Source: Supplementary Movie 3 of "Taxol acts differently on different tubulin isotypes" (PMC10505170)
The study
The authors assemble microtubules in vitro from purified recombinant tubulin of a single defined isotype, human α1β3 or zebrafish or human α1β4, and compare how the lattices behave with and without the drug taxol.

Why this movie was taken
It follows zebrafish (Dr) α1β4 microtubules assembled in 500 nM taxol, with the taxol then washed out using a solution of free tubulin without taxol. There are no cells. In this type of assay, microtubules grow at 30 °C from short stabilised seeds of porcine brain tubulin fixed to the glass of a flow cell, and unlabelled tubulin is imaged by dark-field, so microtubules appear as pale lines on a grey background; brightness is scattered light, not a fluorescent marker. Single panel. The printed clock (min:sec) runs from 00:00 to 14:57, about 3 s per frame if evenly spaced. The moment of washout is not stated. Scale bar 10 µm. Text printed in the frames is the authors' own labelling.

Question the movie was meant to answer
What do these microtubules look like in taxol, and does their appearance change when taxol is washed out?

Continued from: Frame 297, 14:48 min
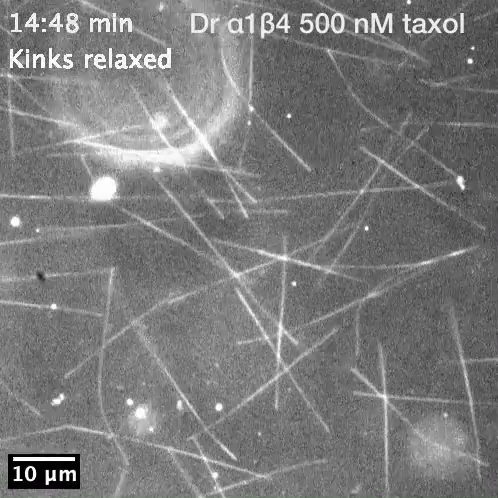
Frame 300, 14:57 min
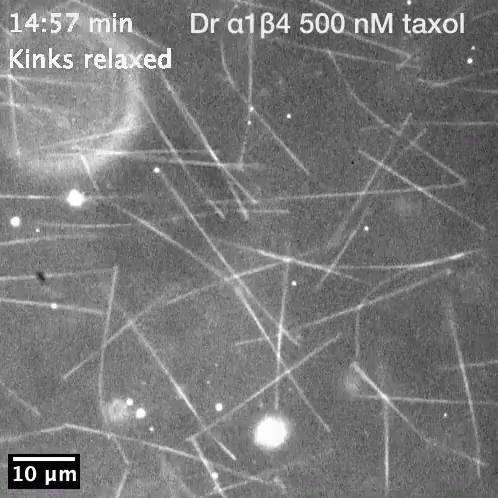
The movie ends with the microtubules assembled and mostly straight, more than four minutes after recoil, with no general return of kinks. At lower right, the upright polymer loses about 9 µm above its crossing between 14:54 and 14:57; that is too fast for ordinary depolymerisation, so this part probably tilted out of focus. Right of centre, a long polymer that had merged with its bowed neighbour pivots away, confirming two overlapping microtubules.

At far right, a drifting particle has left an acute corner that persists at 14:57, where a long, straight, nearly horizontal polymer meets the lower end of the upper-right one; two touching tips seem likelier than one sharply bent lattice.

Overall, zebrafish α1β4 lattice survives washout, and bends such as the bottom-left curve, now within about 4° of straight, have not come back, consistent with taxol-dependent deformation. The lower-right bend is the clear exception: it still turns by about 20°, as it did early in taxol. The curves at upper right, lower left and right of centre were set in the flow and have not recoiled. Because straightening followed flow so closely, this movie alone cannot separate taxol loss from broken contacts.

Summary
GTP-tubulin adds to microtubule ends, while taxol binds β-tubulin inside the tube and stabilises the lattice. In 500 nM taxol, zebrafish α1β4 microtubules grow at roughly 1–2 µm/min from 00:00 to 09:33, with no catastrophe visible. Several acquire true bends, while growth and pivoting show that many early "kinks" are junctions between separate polymers. Between 09:33 and 09:36 strong flow begins and the label changes to "Washing out taxol". Drag aligns loosely held polymers and folds some into hairpins about 2 µm in radius, without obvious breakage. From 10:06 to 10:30 drag falls, the polymers recoil elastically and the label changes to "Kinks relaxed". A few release later, from 11:03 to about 11:27. Most then stay straight until 14:57, pivoting about held points, probably by thermal motion. Tips still advance at about 1.5–2 µm/min after washout, so assembly continues at about the earlier rate. Sudden gains or losses of 6–9 µm are too fast for assembly or ordinary disassembly and probably reflect tilt or focus.

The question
Partly. In taxol, these microtubules form a mixture of straight segments, smooth bows and apparent corners, some of them overlaps. After washout most are straight, without general kink return or depolymerisation. Following single polymers sharpens this. The long bottom-left one is straight at 05:06, curves by 11–17° up to 09:33 and is within about 4° of straight from 10:51 on; the arc descending from the upper right also disappears. One at lower right keeps the same bend of about 20° from 01:54 to 14:57. Others, at upper right, lower left and right of centre, were nearly straight in taxol and gained lasting bends in the flow. In companion movies in the same taxol, α1β4 microtubules still hold bends after 30 minutes, whereas α1β3 ones look mostly straight, so bending depends on isotype and does not simply fade with time. Relaxation after washout therefore fits deformation that needs bound taxol, as the authors conclude. The cause is less clear from this movie alone, because flow itself reshaped the polymers and could have broken contacts, and none of the movies I compared shows a wash with taxol still present.

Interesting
First, flow folds microtubules into tight hairpins that spring back (09:42–10:30). Taxol-stabilised microtubules in gliding assays broke at a mean radius near 0.6 µm [PMC9719553], so survival at about 2 µm need not mean unusual strength. I am confident of the recoil, not of unusual mechanics. Calibrated flow on α1β4 and α1β3, with and without taxol, would measure stiffness and breakage.

Second, lasting bends have different histories. The lower-right bend predates washout and survives it, so it could mark a lattice fault such as a changed protofilament number, or a tether. The bends made in flow more likely reflect tethers or neighbours; right of centre, the bent arm lies along another microtubule. My confidence in any one cause is low. Electron microscopy of the same polymers, or labelled seeds with weaker surface attachment, could separate these.

Third, I see no catastrophe after washout. Residual taxol, ample free tubulin or a stable α1β4 lattice could explain it, and four minutes is a short watch; confidence is low. Fluorescent taxol would time its release, and diluting tubulin after washout, beside polymers never given taxol, would test stability.

